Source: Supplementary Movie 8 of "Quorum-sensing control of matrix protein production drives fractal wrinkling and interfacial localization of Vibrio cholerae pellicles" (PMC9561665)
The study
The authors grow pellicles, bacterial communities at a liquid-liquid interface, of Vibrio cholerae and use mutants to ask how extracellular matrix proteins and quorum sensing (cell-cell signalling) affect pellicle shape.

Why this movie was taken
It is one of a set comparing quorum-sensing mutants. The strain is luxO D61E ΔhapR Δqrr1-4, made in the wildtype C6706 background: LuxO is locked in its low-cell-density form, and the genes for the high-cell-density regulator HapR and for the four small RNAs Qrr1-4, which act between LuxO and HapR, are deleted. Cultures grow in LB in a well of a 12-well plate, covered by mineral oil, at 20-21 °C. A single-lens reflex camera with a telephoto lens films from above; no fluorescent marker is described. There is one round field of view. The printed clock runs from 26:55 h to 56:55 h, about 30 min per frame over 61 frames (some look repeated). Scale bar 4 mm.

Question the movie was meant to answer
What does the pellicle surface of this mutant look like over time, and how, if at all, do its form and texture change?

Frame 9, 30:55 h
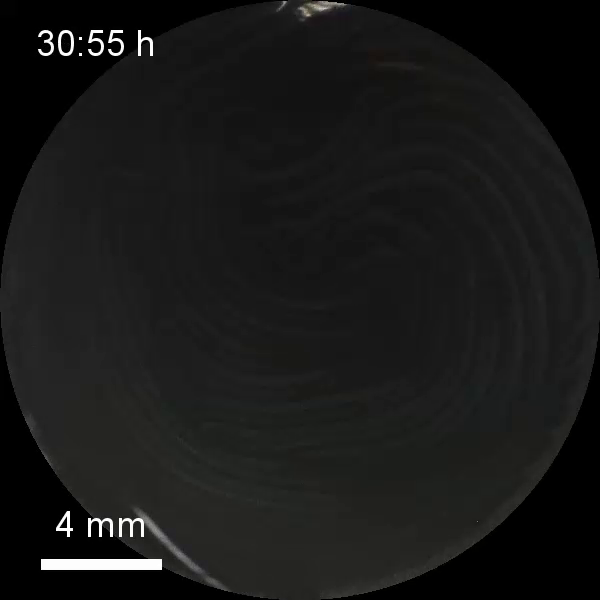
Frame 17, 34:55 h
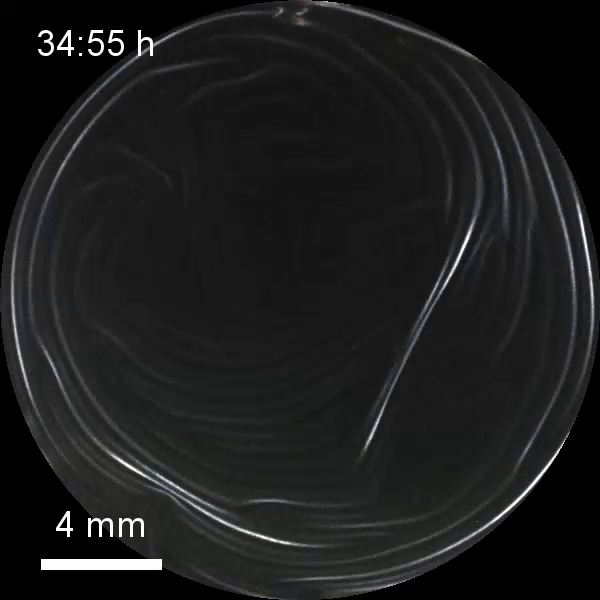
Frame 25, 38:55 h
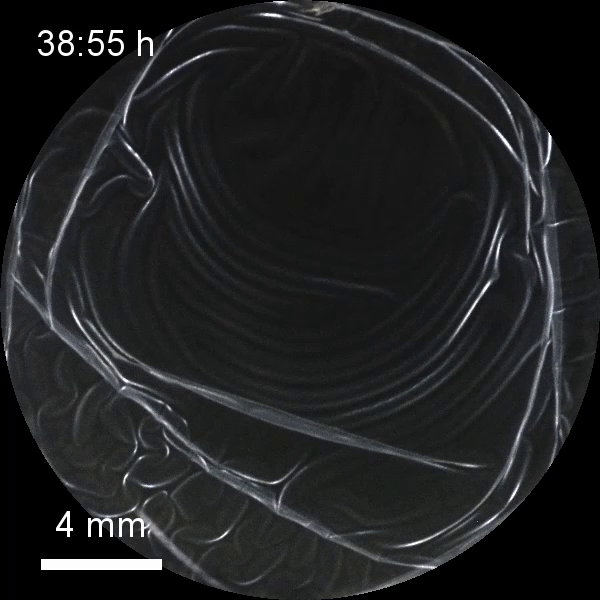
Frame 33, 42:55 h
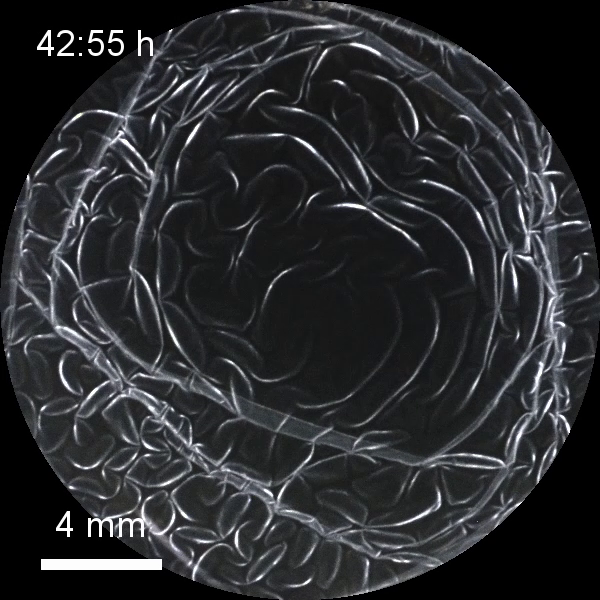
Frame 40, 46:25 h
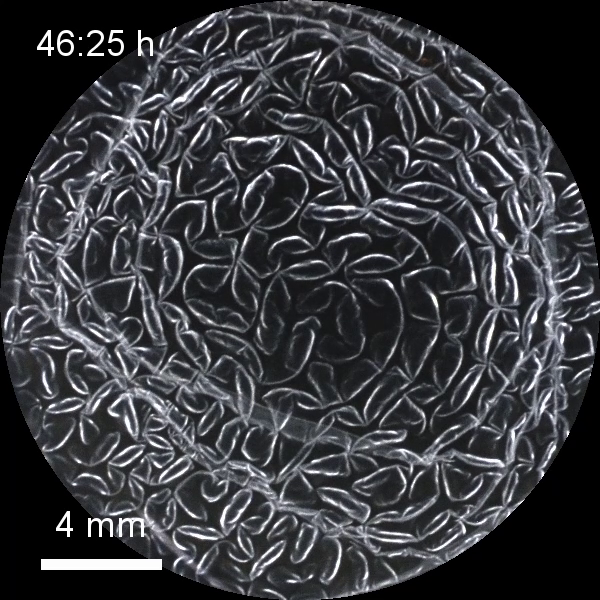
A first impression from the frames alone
One point-like crease tip stays put for about seven hours while nearby ridges are redrawn, and a later fold passes through it. Seen: faint crossed ridges gather here at 32:55 to 33:25 h, and a small sharp tip is present at 34:25, 34:55 and 35:25 h. It is hard to identify at 35:55 h, then appears at 36:55 h in nearly the same place and grows into a pointed kink by 37:55 h. From 36:55 to 41:55 h it moves by no more than roughly 0.2 mm, while neighbouring rings shift or vanish. By 40:25 h an inner fold runs through or against it. The notes call the early interior mobile and do not mention this fixed site. Inference: the film may hold a local defect, such as a cone-like point where bending is concentrated, a thicker cell cluster, or a site anchored to something below. Such a defect would scar the film early and help decide where a later fold forms. If so, part of the final layout is set many hours before the interior locks.

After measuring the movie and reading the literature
A lasting crease point in a bacterial film
In one growing Vibrio cholerae film, a sharp crease tip stayed within about half a millimetre for six to seven hours while ring wrinkles around it were redrawn; a later fold formed against it, but other lasting points did not attract folds.

First, what failed. The idea that this crease tip helps decide where a later fold forms did not survive a count. Of 16 points that persisted before the later folds, 5 in this movie and 11 in Movie 6, only one was met by a new long fold, and it is the tip in question; random places are met 18-19% of the time. The test is coarse, since some points are kinks on locked folds or bright specks, but it gives no support for steering. Height, thickness and cell density, needed for cause, cannot be measured here, and there is no replicate well.

What holds is the lasting tip, in one well. The young pellicle carries faint concentric wrinkles that change position almost every half hour. In the upper left, a short crease points inward and ends in a sharp tip, located from 34:25 to 40:25 h; its finger-like crease remains visible to 42:55 h. A detector given no knowledge of the site finds a corner within 0.4 mm in 12 of 13 frames, against at most 6 anywhere in the well for rotated detections. The result is significant in all six detector settings, though the count falls to 6-8 of 13 at the tighter radius. Patch correlation did not single the site out. Before 34:25 h persistence is not established.

'Stays put' needs correcting. The tip drifts about 0.5 mm in all, with a 0.33 mm step at 36:25-36:55 h as a straight fold forms beside it; afterwards it moves no more than 0.2 mm. Fixed glare does not take that step, so the mark belongs to the film. In Movie 6, bright specks wander only about half a millimetre while rings sweep past. The simplest reading is that the film hardly moves, its wrinkles shift phase, and the crease is carried by the material.

Rings bend around the tip, and it becomes the rounded end of a two-edged crease. That fits a curvature-focusing point defect, which is inference. A seed such as a cell cluster is neither shown nor excluded.

The later fold abuts the tip; it does not pass through it.

Movie 6 has one similar tip, 6 of 9 frames, but 1 of 9 in the strictest setting. Movies 5, 7 and 9 lock too early.

The source paper shows this strain only as an endpoint pellicle and a colony. The nearest report, from the same group, has colony-boundary defects pinning ridges in V. cholerae pellicles. What is left as new is one lasting tip among mobile rings: a modest new case of a known kind.

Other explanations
1. Object or reflection fixed to the well, about 3%: the mark steps 10 px while the glare does not, and it is part of a crease.
2. Chance recurrence of unrelated tips, about 5%: against, checks.
3. A geometrical weak place, the indentation where ring families meet, that remakes a tip each time, about 15%: cannot be separated at 30 min per frame.
4. A cell cluster, thin spot or speck as seed of the defect, about 30%, overlapping with the best explanation. For: faint spot in f10, bright dot at the tip in f20-21. Against: no spot persists f11-14; a bright crease end looks the same. No thickness or cell label.
5. The tip decides where the later fold forms (reader's inference), about 12%. For: kinked ring at f26, contact at f27. Against, by count: long new ridges came within 3 px of the neighbourhood of 1 of 5 persistent points in Movie 8 and 0 of 11 in Movie 6, against 18-19% of random points, i.e. 1 of 16, about 3 expected; the one is this tip. Limits: the points include locked fold kinks and Movie 6 specks, and ridges within 5 px of older ones are excluded, which biases against points on old ridges. 8.5% of the interior lies within 5 px of a new long ridge. By eye, the crease tip near (285,465) in f22-23 was missed by the next fold.

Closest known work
Nearest: PMC8157956 (opened, passages), same group: in 'bypass mode' V. cholerae pellicles, microcolony boundaries 'establish local defects that pin the sites of formation of 2D ridges'. Same: local film defects pin ridges. Different: there primary wrinkles are absent and the defect is a colony boundary. Left as new: one lasting tip amid mobile rings, in a quorum-sensing mutant; fold-pinning by it is not shown here.
PMC5520158 (opened, passages): wrinkled sheets as smectics with domain walls, disclinations and apparent d-cones; theory, simulation and passive sheets, no growth.
PMC10983783 (opened, passages): mobile d-cones nucleating at geometrically set places in sheared thin sheets; millisecond dynamics.
PMC6453567 (abstract only): mechanical instability in V. cholerae biofilms.

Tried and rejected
Fold steering: tested and came out against, 1 of 16 points, 18-19% expected by chance. Patch cross-correlation with 66-67 peers did not single out the site (0.12-1.00 of peers as good or better in each step; a check gave no output); it rewards parallel rings and fails when rings redraw round a tip, so it does not support the claim. A brightest-pixel tracker jumped to other ridges (f18, f19, f20, f23, f26) and was dropped. Movie 6's most persistent corners near (128,296) and (142,331) are bright specks; reused as a film-motion control. Extending the tip back to 32:55 h: within chance in most settings. Cannot be run: height, thickness, cell density, faster frames, replicate wells.

